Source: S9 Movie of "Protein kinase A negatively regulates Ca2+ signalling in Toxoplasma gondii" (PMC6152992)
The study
The authors ask what PKAc1, a catalytic subunit of the cAMP-dependent protein kinase A, does in Toxoplasma tachyzoites, the motile stage that enters host cells. They use a conditional knockdown line (PKAc1 cKD) in which adding anhydrotetracycline (ATc) depletes PKAc1.

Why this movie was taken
It films PKAc1 cKD tachyzoites treated with ATc (live-imaging methods: 1 µg/mL overnight), to compare with a parental line and untreated cKD parasites. Parasites express GCaMP6 (green, brighter when cytosolic calcium rises) and mCherry (red, the reference for the GCaMP6/mCherry ratio); both together look yellow. These are overlaid on a transmitted light image (grey) of the unlabelled host cells, human foreskin fibroblasts or mouse embryonic fibroblasts (which is not stated for this movie). Single panel, confocal, typically five z-planes over 5 µm, about 1.3 s per frame. The printed clock runs from -123.69 to 476.14 s. The scale bar length is not stated.

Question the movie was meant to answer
How does the calcium signal in individual parasites change over time as they interact with a host cell, and what do the parasites and the host cell do?

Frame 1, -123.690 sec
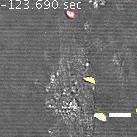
Toxoplasma tachyzoites are extracellular here, around the granule-rich body of a fibroblast that they could invade. In a tachyzoite, cGMP signalling through PKG releases stored calcium, and calcium-dependent kinases then drive microneme secretion and the actomyosin motor. The parasite glides, attaches by its apical end, and pushes through a moving junction into a vacuole made largely from host plasma membrane. In normal invasions calcium is high during motility and falls around entry, as the parasite switches from moving to settling. PKAc1, a cAMP-responsive kinase, could help impose that switch, so depleting it tests whether parasites can still quiet their calcium and stay inside a host that remains intact.

The parasites already differ in calcium state. The one beyond the granular region, away from the cell body, is dominated by mCherry, suggesting low cytosolic calcium. The one against the cell's flank and the one farther along its margin carry clear GCaMP6 signal over mCherry, consistent with raised calcium, as does a fourth just entering view, although saturation in the overlay prevents ranking them. The fibroblast looks intact, with its granules clustered in the cell body. The negative clock probably counts down to a chosen event such as entry; one still cannot show who is gliding or attached.

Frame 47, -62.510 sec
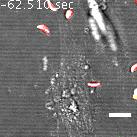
Calcium falls in the tachyzoite at the fibroblast's flank: it goes from strong GCaMP6 to mCherry-dominated within about 20 s, then stays low. It turns slightly but remains at the flank, so it has probably attached; these frames cannot show whether it has entered. PKAc1 depletion therefore does not lock every parasite at high calcium. Pumping back into stores or out of the cell could still end a calcium pulse.

Other parasites are travelling. The one along the cell margin leaves, still GCaMP6-bright, and two bright newcomers arrive on that side. One of these, a curved cell, loses its GCaMP6 signal within about 10 s yet keeps advancing, while its neighbour stays bright as it moves away. A low-calcium parasite also advances on the opposite side. If this is gliding rather than drift, the motor outlasts the calcium peak. The fibroblast stays spread and granular, with no collapse.

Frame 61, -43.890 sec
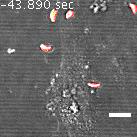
Calcium remains independently controlled in each parasite. The tachyzoite nearest the top edge turns upright and shifts toward the fibroblast's upper side while mCherry-dominated, then becomes clearly GCaMP6-rich within the last 3 s. That speed fits release from internal stores rather than slow reporter accumulation, although the rise must persist to count as a sustained signal. Its neighbour, a body length away, stays low and nearly still, so a shared stimulus has not triggered both.

The low-calcium tachyzoite on the opposite side from the flank-bound one advances more than a body length toward the fibroblast, changing its bend and orientation as it goes. Unlabelled debris sweeps the same way much faster, so flow may push it, but its slower, turning path suggests substrate contact and probably some gliding. The flank-bound parasite holds its place despite that flow, supporting attachment; it remains low in calcium, and entry is still unproven. The fibroblast keeps its shape and granules.

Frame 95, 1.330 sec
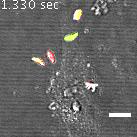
Calcium climbs to its strongest level so far in one tachyzoite as it moves onto the fibroblast's thin upper part. This parasite, previously mCherry-dominated near the top edge, gains GCaMP6 signal within about 8 s as a bright newcomer meets it. They then separate, and the probable original continues toward the cell body, GCaMP6 now outweighing mCherry. Contact need not have triggered the release. In the last 6 s or so it also loses the bright, refractile core that every other parasite here keeps, including the equally GCaMP6-rich newcomer. It may be flattening against the host or starting to slip beneath its membrane; the parental line loses the same core when a parasite enters. Clock zero may therefore mark entry, although no constriction at a moving junction is resolved.

The earlier calcium rise did persist: that tachyzoite stays GCaMP6-rich for roughly 30 s while following a curved path, probably gliding, then dims and partly brightens again. This suggests renewed release competing with clearance. Its low-calcium neighbour advances a little, then mostly pivots near the fibroblast's edge. The flank-bound parasite remains low; its outline becomes bent and irregular, possibly as it moves against an adjacent granule. The fibroblast shows no collapse.

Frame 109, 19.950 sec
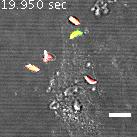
Calcium stays high in the parasite on the fibroblast's thin upper part: GCaMP6 outweighs mCherry throughout these 19 s, while it creeps forward about half a body length and pivots. Sustained release, or slow clearance, would explain this. Its core stays flat and barely refractile, unlike all its neighbours, so it has probably slipped into or under the host, although no constriction shows and a change in focal height could contribute. If so, the normal fall is late: in companion movies of treated parental and untreated knockdown parasites, the invader's calcium drops within 12 to 20 s of clock zero. A delay is expected if PKAc1 helps impose that fall.

The bright newcomer beside it starts losing GCaMP6 signal in the last few seconds as it turns, so clearance still works in some depleted cells. The flank-bound parasite, still low in calcium, swings repeatedly through different orientations and regains a clean crescent. This argues against enclosure in a vacuole and suggests twirling or pivoting on an attached end; its earlier irregular outline was more likely rapid turning captured across z-planes than contact with a granule. The low-calcium parasite near the margin now shows a similar outline, while its intermediate-calcium neighbour moves away. The fibroblast remains intact.

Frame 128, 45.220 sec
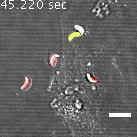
Calcium stays high in the parasite on the fibroblast's thin upper part although it has almost stopped moving. GCaMP6 still dominates or matches mCherry, with at most a small decline, and the cell shifts only slightly while its neighbours keep swinging round. In a tachyzoite calcium normally rises to drive motility, so a high signal in a nearly still cell fits one that has entered, or is firmly attached, without turning calcium off. That is what loss of PKAc1 might cause, but entry remains unproven.

Elsewhere calcium is cleared. The parasite moving away beyond the margin turns and becomes mCherry-dominated within about 15 s, so the clearance machinery works without normal PKAc1. The low-calcium parasites at the margin and flank keep pivoting, probably held by one end. The former newcomer also pivots, then swings against the high-calcium cell; there, bright transmitted light hides its calcium state. The fibroblast keeps its spread shape and granules.

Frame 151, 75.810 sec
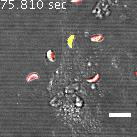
The parasite on the fibroblast's thin upper part keeps its calcium high for another 30 s, now more than 70 s after clock zero. GCaMP6 stays strong against mCherry; any small decline is hard to judge in a saturated overlay. It turns slowly and steadily through roughly 40°, shifting only slightly, while its neighbours flip between orientations within seconds. That slow, one-way turning suggests it is restrained, either enclosed in the host or firmly attached. If enclosed, it has failed to quiet calcium, consistent with missing PKAc1 activity, but no vacuole is resolved.

The former newcomer touching it proves mCherry-dominated, then pivots and pulls more than a body length away, so contact did not pass on the high-calcium state. The flank and margin parasites remain low while still reorienting, and two more low-calcium cells arrive at the edges of view. High calcium is therefore not universal after depletion. The fibroblast remains spread and granular.

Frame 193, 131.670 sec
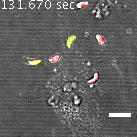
A low-calcium tachyzoite switches to a high-calcium, moving state. The outer of the two parasites sharing one side of the fibroblast had advanced with little change in calcium and then nearly paused. At about 124 s it becomes GCaMP6-rich within a frame or two, in the same place and posture, so this is the same cell and not a newcomer. Only about 4 s later does it set off, travelling roughly a body length in a few seconds while turning, then heading away from the host. Its doubled outline suggests rapid travel between z-planes. Calcium rising first and travel following fits release from stores, with calcium-dependent kinases driving motility. Low calcium here was therefore a reversible state.

The parasite on the fibroblast's thin part remains high in calcium beyond 130 s and has nearly stopped turning. GCaMP6 shows no decline against mCherry, though mCherry bleaching could mask one. Its restraint and unquenched calcium support entry without shut-off, but a vacuole remains unresolved.

The other visible parasites stay low while mostly pivoting or reorienting. Rounded structures in the host body shift slightly, perhaps by ordinary organelle movement; the fibroblast does not collapse.

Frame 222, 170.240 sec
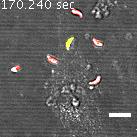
Calcium in the outer parasite proves to be a pulse. It stays GCaMP6-rich as it twists through rapid shape and orientation changes, then becomes mCherry-dominated between about 150 and 164 s as it travels farther from the host. Release therefore gives way to clearance within roughly 30 s, even with PKAc1 depleted. The contrast is the parasite on the fibroblast's thin part, still high in calcium at 170 s and barely turning. Its persistent signal is not a general failure of clearance, and could reflect continued release after entry, still unproven.

The fibroblast shows its first possible response. In the last 7 s or so, rounded structures in its body rearrange, and marks on its thin upper part, together with the high-calcium and flank parasites, shift slightly toward the body, while a nearby debris cluster stays put. Early retraction or cytoskeletal failure could do this, but a focus change could contribute, and the cell has not collapsed. The other parasites remain low in calcium, reorienting or moving modestly.

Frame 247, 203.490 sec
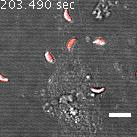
The fibroblast is now clearly retracting. Marks on its thin upper part and the rounded structures beyond them move steadily toward the cell body over all 33 s, and its upper margin pulls back, while the debris cluster stays put; this makes the focus-change explanation unlikely. Lost adhesion, contraction or membrane damage by a parasite could each cause it, and nothing here reports permeability.

The parasite on the thin part makes a brief move of its own while its calcium is still high: between about 175 and 178 s it swings and shifts roughly a quarter of a body length away from the cell body, against the retraction. It then drifts back inward. Its long calcium signal ends after retraction begins, GCaMP6 giving way to mCherry between about 194 and 200 s. PKAc1 depletion therefore delayed its shut-off without abolishing it, perhaps because release stopped or stores ran down. Even now, mCherry-dominated like its neighbours, it lacks their bright refractile core, so the flatness is not just a by-product of strong GCaMP6. That supports its still lying in or under the thin host layer, although the host is drawing back around it.

The flank parasite instead keeps its refractile core and travels inward with the adjacent granule, supporting attachment to the host surface. The other parasites stay low in calcium and keep reorienting.

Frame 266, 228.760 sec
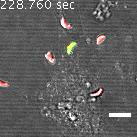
Calcium in the long-lived signaller rises a second time. This parasite, at the edge of the retracting fibroblast, stays mCherry-dominated until about 217 s, then becomes strongly GCaMP6-rich by 225 s and remains so. My suggestion that its stores had run down now looks unlikely: they still held, or had regained, enough calcium for another release, so the earlier fall was a lull rather than a lasting shut-off. Weak restraint of the signalling that drives release is what PKAc1 loss might produce, though depleted neighbours stay low.

The parasite holds its orientation and barely moves as calcium rises. Its small drift toward the host came mostly beforehand and parallels the retraction, so it may be tethered and dragged; gliding is not evident.

The fibroblast keeps retracting: its granules and the flank parasite move farther inward while the debris cluster stays put. Because retraction preceded this second rise, the new calcium release cannot have started it. Whether the host membrane is breached remains unknown.

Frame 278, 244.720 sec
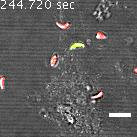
The second calcium rise in the long-lived signaller is now followed by movement. The parasite stays GCaMP6-rich and almost still until about 243 s, then within one frame, under 2 s, swings round by about 50 degrees and advances a little under half a body length, sideways and slightly away from the retracting fibroblast. Because the host is moving the opposite way, dragging cannot explain this step. Motor activation by calcium-dependent kinases probably drives it. The lag of 20 s or more after calcium rose suggests that high calcium was not immediately sufficient, perhaps because an attachment had to release first.

At the same step its flat profile abruptly regains a brighter, more refractile core, reversing the loss seen as it moved onto the host. It has probably begun to come out from under the host layer, by its own motility, by loss of the cover, or both. No vacuole or exit point is visible, and a tilt or change of height could add to the effect.

Its neighbours pivot while remaining low in calcium, so turning alone does not require a similarly strong signal. The fibroblast keeps drawing in: the flank parasite and adjacent granule shift together toward the cell body, and the rounded structures there become less distinct, consistent with continuing collapse of its spread shape.

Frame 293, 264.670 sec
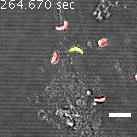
The long-lived signaller keeps its calcium high but does not go on travelling, so its short advance was not the start of sustained gliding. It stays GCaMP6-rich, now about 40 s into the second rise, while turning slowly one way and moving steadily toward the fibroblast. That movement closely matches, in distance and direction, the granule beside the flank parasite and the marks on the host's thin part, while the debris cluster stays put. The parasite is therefore probably still tethered to the retracting host, so full detachment is unlikely. Its refractile core does not fade again, however, and tends to strengthen, so it is probably still becoming uncovered as the host draws away. Calcium alone evidently does not ensure travel here; a remaining attachment could hold it back.

The fibroblast continues to retract, and the flank parasite shifts with the adjacent granule while turning. Tethering is not general: the low-calcium parasite near the upper margin moves away from the host early, then holds its place as the cell withdraws. The other parasites also remain low in calcium while pivoting or drifting.

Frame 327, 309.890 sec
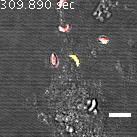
The long-lived signaller still does not quiet its calcium. It stays GCaMP6-rich for the whole interval, now roughly 85 s into its second rise, although saturation could hide a modest decline. It makes no independent run: it turns slowly one way and moves toward the fibroblast at nearly the pace of the granule beside the flank parasite, which strengthens the case for a tether to the retracting host. By about 285 s it is as refractile as the parasites outside the host, so it is now probably uncovered yet still held. Sustained calcium without travel fits persistent release in a held parasite, as PKAc1 loss might allow.

The fibroblast keeps drawing its upper part inward with no recovery, though more slowly toward the end, while the debris cluster stays put. Between about 279 and 287 s the flank parasite swings from pointing outward to lying alongside the granule, and remains there, so it too is still attached. Its mCherry, already weak, all but disappears during this swing, so its calcium can no longer be read. Other parasites just as bright in transmitted light keep visible fluorescence, so masking alone is unlikely; it may have been lifted out of the fluorescence planes as the host thickens, or lost its reporters. The other parasites mostly pivot at low calcium, and another mCherry-dominated one arrives beyond the upper margin.

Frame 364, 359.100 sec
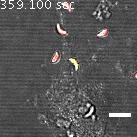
Calcium stays high in the long-lived signaller for another 49 s, now about 135 s into its second rise. GCaMP6 still roughly matches or exceeds mCherry, and a slightly stronger mCherry contribution in parts of the cell at the end is too small to count as clearance. A signal this long without travel probably needs release, or entry from outside, that keeps pace with pumping; weak shut-off after PKAc1 loss could allow that. The parasite barely turns and drifts only slowly toward the fibroblast.

The fibroblast's retraction is running down: the granule beside the flank parasite moves inward only about a third as far as in the preceding 45 s, with no re-spreading. The signaller's drift is about the same size, so a tether to the host remains plausible. The flank parasite also swings gradually toward the host's interior, shifting a little farther than the upper granules, but its calcium remains unreadable.

Low-calcium parasites keep pivoting outside the host, and another arrives beyond the fibroblast's flank, so sustained high calcium remains exceptional here.

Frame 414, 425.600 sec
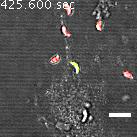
Calcium in the long-lived signaller falls and then recovers a second time, so its signal is better described as repeated long releases than as one unbroken failure to shut off. The parasite stays GCaMP6-rich to about 370 s and becomes mCherry-dominated by about 378 s. It flickers partway back once, then brightens from about 396 s and is high again by 402 s. Clearance therefore still works, and its stores evidently remain releasable. Without normal PKAc1, the signalling that drives release may keep restarting, but only this parasite shows it. The new rise brings no travel: the parasite barely turns and drifts only slightly toward the host.

The fibroblast's retraction slows further and has essentially stopped by about 390 s. A beaded strand between it and its former territory is now clearer, probably a retraction fibre; the signaller lies beside it, a plausible tether. A low-calcium parasite farther out repeatedly pivots along the same strand, perhaps attached to it. The flank parasite swings more upright within the granular body, its calcium still unreadable.

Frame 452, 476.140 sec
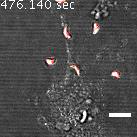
Calcium in the long-lived signaller falls a third time. GCaMP6 stays strong to about 460 s, then gives way unevenly, with a partial recovery near 472 s, to mCherry dominance by 476 s. A drop this quick points to clearance, not reporter bleaching. The third high phase lasted about a minute, against roughly 205 and 150 s before, perhaps because stores or the release drive are weakening, though the recording ends before another rise could show. PKAc1 depletion thus permits long, repeated releases here, while neighbours stay mostly low.

The parasite keeps its orientation and shifts slightly inward along the strand, supporting a tether. The low-calcium parasite on the strand swings across it and back while staying put, so it is probably attached too. Another advances about a body length toward the fibroblast, by drift or gliding.

The fibroblast's retraction has stopped: most of its body holds still, and the granule beside the flank parasite drifts back outward a little, without re-spreading of the cell. The signaller remains refractile and held beside the strand. Its entry and re-exposure are inferred from its profile, and no membrane breach was measured, so the cause of the collapse remains open.

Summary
Toxoplasma tachyzoites release stored calcium to drive secretion and gliding, then normally quiet it around host entry. PKAc1 restrains this motile programme and prevents premature exit from the host (PMC11321763). In these PKAc1-depleted parasites, calcium was controlled cell by cell. The flank parasite dropped from high to low before -100 s, and an outer parasite brightened at about 124 s, set off about 4 s later and was low again by 164 s, so clearance still worked. One tachyzoite behaved differently. Its calcium rose at about -13 s, just before it moved onto the fibroblast's thin part, and stayed high to about 195 s while it nearly stopped. It was high again from about 222 to 372 s and 402 to 460 s, and low at the end. It lost its refractile core around clock zero, as invaders do in the parental line, and regained it abruptly at about 244 s, so it probably entered and was later uncovered. The fibroblast began retracting at about 163 s, slowed after about 290 s, had essentially stopped by 390 s and never re-spread. Retraction carried the flank parasite inward and left a beaded strand, probably a retraction fibre.

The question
The movie answers much of this. Calcium clearly varies between parasites: at 19.950 and 170.240 s the signaller is GCaMP6-rich beside mCherry-dominated neighbours. It is high again at 264.670 s after an intervening fall, and low at 476.140 s. In the treated parental and untreated knockdown movies, the invader's calcium falls within 12 to 20 s of clock zero and stays low for at least the next 100 s; here it stays high for about 195 s. That supports delayed shut-off after PKAc1 loss, although one parasite per movie cannot show how common it is. The signaller shifts about half a body length around entry, then stays nearly still apart from short steps near 177 and 244 s and drift with the host. The host is spread at 19.950 s, retracting by 264.670 s and withdrawn at 476.140 s, with collapse starting before the signaller's first calcium fall and before the step that uncovers it. Entry and re-exposure are inferred from the loss and return of refractility; no moving junction or vacuole is resolved, nothing reports membrane breach, and saturation limits calcium comparisons.

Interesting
1. High calcium came with little travel. The signaller stayed nearly still through three long high phases, while low-calcium neighbours moved and the outer parasite travelled seconds after its own rise. Being enclosed at first, and then tethered to the retracting host, could hold it, or its motor may not follow calcium. I am confident of the pattern but not the cause. Imaging the moving junction and host membrane, and blocking the motor, would separate these.

2. The host retracted about 165 s after clock zero. The perforin PLP1, a calcium-triggered microneme protein that helps parasites leave host cells (PMC9113570), could injure it if the signaller kept secreting, but unrelated loss of adhesion could also cause it. In the companion movie of depleted parasites lacking PLP1, the host texture stays in place for the whole recording, which fits a PLP1 role, but that is one cell each. A membrane-impermeant dye and host calcium imaging would test it.

3. The flank parasite, always refractile and so probably outside, ended within the granular body as a bright crescent whose fluorescence vanished as it swung round at about 279 to 290 s. Equally refractile neighbours kept theirs, so masking by transmitted light is not enough. It may have been lifted out of the fluorescence planes as the host thickened, or lost its cytosol. I favour the first, with low confidence. Deeper z-stacks and staining for externally exposed parasites would tell.

